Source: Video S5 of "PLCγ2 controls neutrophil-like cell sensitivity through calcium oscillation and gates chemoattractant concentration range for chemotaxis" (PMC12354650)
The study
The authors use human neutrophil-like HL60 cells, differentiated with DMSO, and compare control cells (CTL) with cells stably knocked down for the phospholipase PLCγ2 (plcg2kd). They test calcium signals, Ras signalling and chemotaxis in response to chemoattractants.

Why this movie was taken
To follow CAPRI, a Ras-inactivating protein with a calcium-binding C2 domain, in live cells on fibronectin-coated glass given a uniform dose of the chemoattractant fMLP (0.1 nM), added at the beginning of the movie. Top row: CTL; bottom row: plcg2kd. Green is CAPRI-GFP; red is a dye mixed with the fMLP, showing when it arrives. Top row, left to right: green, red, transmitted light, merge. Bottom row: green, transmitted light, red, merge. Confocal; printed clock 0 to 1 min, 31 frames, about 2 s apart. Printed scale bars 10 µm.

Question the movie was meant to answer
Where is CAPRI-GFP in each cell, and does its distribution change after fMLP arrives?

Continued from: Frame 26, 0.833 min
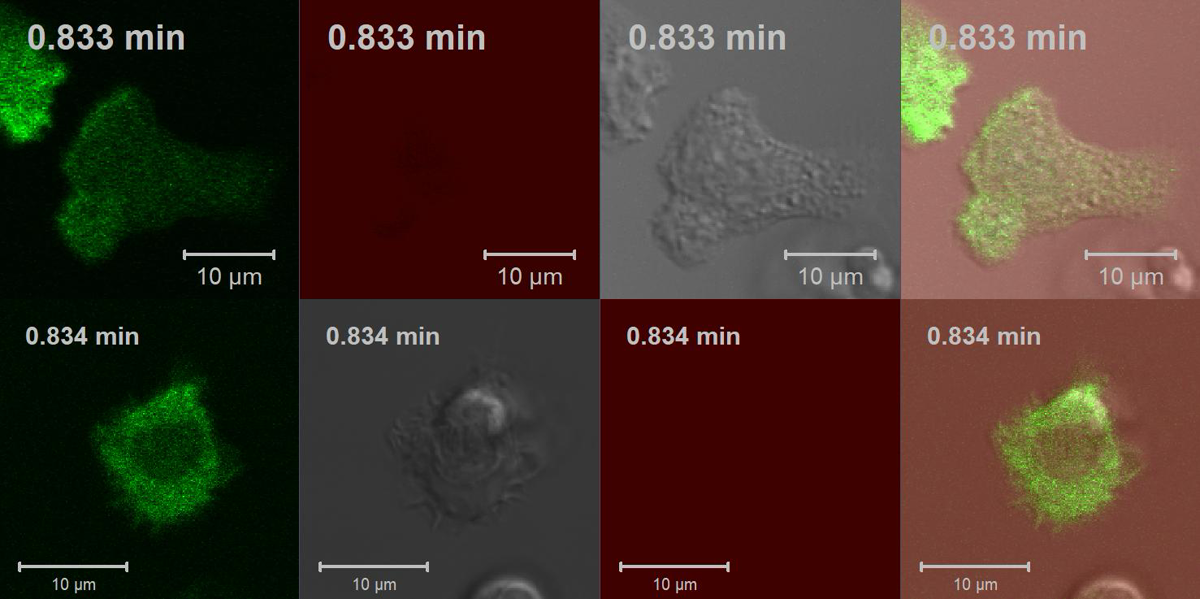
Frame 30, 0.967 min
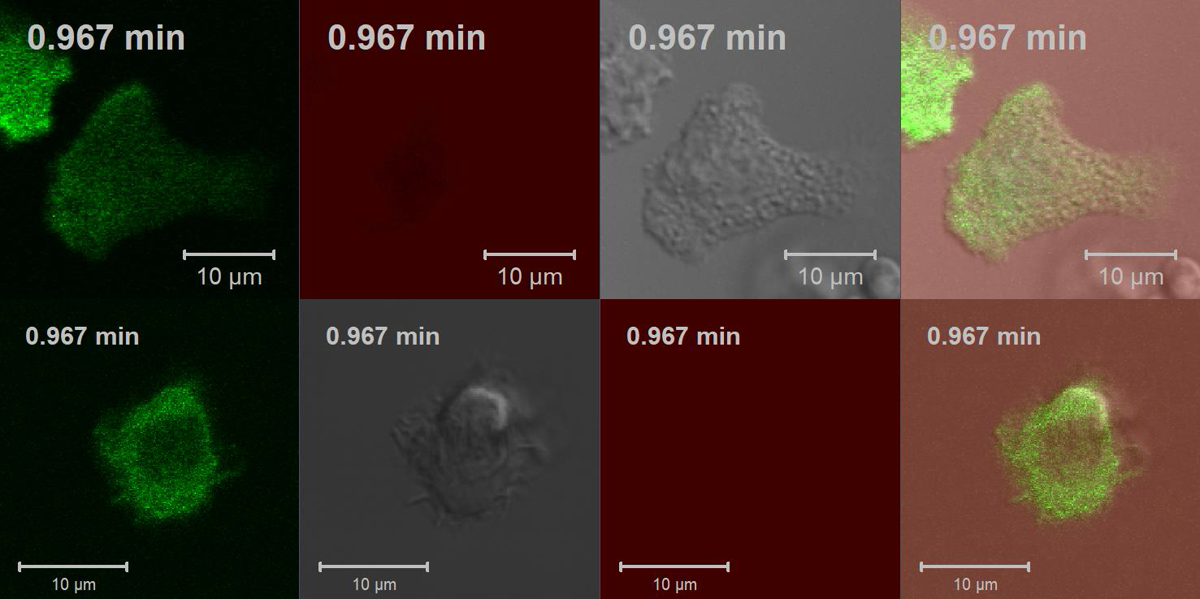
About 56 s after fMLP arrived, the CTL cell is merging its two protrusions into one broad front rather than letting one win. Over about 8 s the edge between them advances about 2 µm and fills most of the cleft, while the lower lobe gains under 1 µm and loses its separate outline. Granular cytoplasm is now continuous across it, so actin-driven advance of the intervening edge, plus cytoplasmic flow, probably joined the lobes. The upper lobe keeps its blunt tip, and the narrow rear stays extended. Dye exclusion spreads back across the cell body, so the cell has thickened or the focal plane has risen.

CAPRI evens out as the lobe merges, remaining slightly stronger, and diffusely, behind the lower front. The border on the newly advanced edge weakens to about 1.1 times the cytoplasm behind it, partly because that cytoplasm brightens. The thin line on the upper lobe persists at about 1.2 times, so it is weak but not a passing flicker.

The plcg2kd cell softens one corner, and its dim centre reaches nearer one edge, perhaps through a focus change; CAPRI still forms no membrane rim. One followed cell of each genotype cannot show whether PLCγ2 accounts for the difference in border CAPRI.

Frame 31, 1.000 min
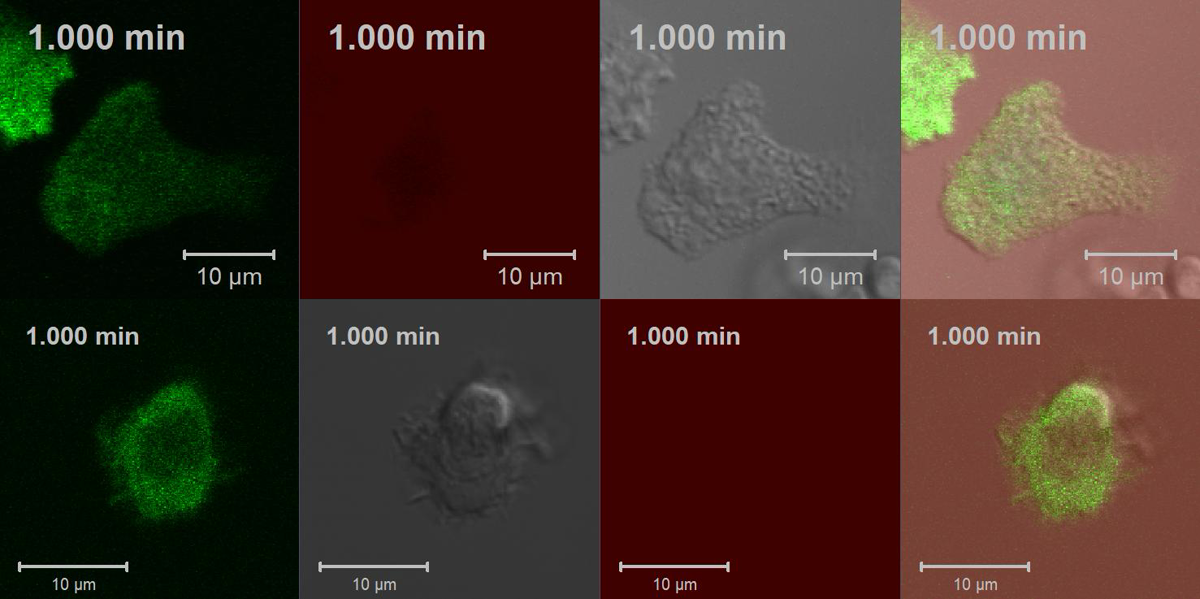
The CTL cell continues to round its merged lobes into one front, and most CAPRI is cytosolic in both cells as the movie ends. In 2 s the edge between the CTL lobes advances about another 0.5 µm, probably by actin-driven protrusion, while the upper lobe keeps its blunt tip and the rear stays extended. CAPRI behind the lower front fades a little further into the cytoplasm, leaving only about a 10–15% excess along the front and upper lobe. Dye exclusion keeps increasing, so thickening or a focus shift may help to blur the border.

In plcg2kd, CAPRI weakens in the side extension and spikes but still surrounds the dim centre. The extension persists in transmitted light, so it has probably thinned or left the focal plane rather than retracted.

Over the minute, the CTL cell remodelled its front more and carried a patchy CAPRI border there, strongest about 8–10 s after fMLP, lost where the edge retracted and regained where it advanced again. That border predates fMLP, so it may report front activity more than the stimulus. The plcg2kd cell never formed one. How calcium behaved in these two cells is unknown, because neither carries a calcium reporter.

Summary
In neutrophils, fMLP receptors act through Gi to activate Ras and PI3K, while phospholipase C makes IP3, which releases stored calcium. From other work, raised calcium lets CAPRI's C2 domain bind the plasma membrane, where CAPRI switches Ras off, and CAPRI sits at the leading front of chemotaxing HL60 cells (PMC9630474). Before fMLP (0.000 min), the CTL cell was already polarised, with CAPRI in the cytosol and in a band at its broad end. The plcg2kd cell was compact and spiky, with CAPRI around a dim, probably nuclear, centre. fMLP arrived at about 0.033 min, and both cells spread by roughly 10–15% over the next 12 s. The CTL front band weakened, then strengthened at 0.167–0.200 min and relaxed by 0.333 min, while CAPRI gathered at the upper shoulder, where a knob grew by 0.433 min. Two lobes had formed by 0.700 min, the lower one filled with CAPRI, as the edge between them retracted and lost its CAPRI border. The cleft was deepest near 0.767–0.800 min; the edge then advanced, regained its border and largely merged the lobes by 1.000 min. The plcg2kd cell changed shape only modestly, and its side extension and spikes lost CAPRI signal at the end. Much of this remodelling is probably actin-driven, but no untreated cell shows whether fMLP caused it.

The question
The movie answers this partly. In both followed cells most CAPRI is cytosolic before fMLP and at the end. In CTL, a border about 1–2 µm thick along the front holds CAPRI at about 1.5 times the deeper cytoplasm before fMLP, about 1.3 times at 0.133 min, nearly 1.8 times at 0.167–0.200 min and about 1.1 times by 0.333 min. That rise, 8–10 s after arrival, may be weak, transient recruitment, but it barely exceeds the starting band and a focus change coincides with it. Later the border returns to about 1.5 times at 0.533 min, vanishes where the edge retracts (0.700 min) and reappears where it advances (0.833 min), so it follows protrusion. The border excludes little dye, which argues against simple thickness, whereas the filled lower lobe at 0.700 min does exclude dye. In plcg2kd no border enrichment develops. For comparison, the CTL cell in the companion 10 nM movie builds a clear front-border band, from none, within about 4 s of dye arrival. The response here is therefore weaker, and with one followed cell per genotype, no PLCγ2-dependent difference can be established.

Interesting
CAPRI's border in CTL switches with edge behaviour: lost on retraction, regained on re-advance within about 8 s (0.700–0.833 min). CAPRI may bind the active front through its membrane lipids or actin cortex, or collect in its ruffles. I am fairly sure of the association, unsure of the cause. Co-imaging CAPRI with a membrane marker, F-actin and calcium, and testing a C2-deleted CAPRI, would separate these.

The CTL cell splits and then rejoins its front under a uniform stimulus (0.433–1.000 min), and its lower lobe swells smoothly, then becomes granular and merges. Local Ras–PI3K activity may compete between sites, and the lobe may begin as a pressure-driven bleb that actin later stabilises. The shape changes are clear, the mechanisms guesses. A Ras or PIP3 biosensor in many cells, with and without fMLP, and myosin II or Arp2/3 inhibition would test them.

The plcg2kd cell shows a dim CAPRI centre throughout, while the CTL cell shows none as distinct. The knockdown cell may be rounder and less spread, perhaps because PLCγ2 supports adhesion or spreading. Confidence is low, since focal plane or cell-to-cell variation could explain it. Z-stacks with nuclear and membrane stains, many cells and a PLCγ2 rescue would test it.

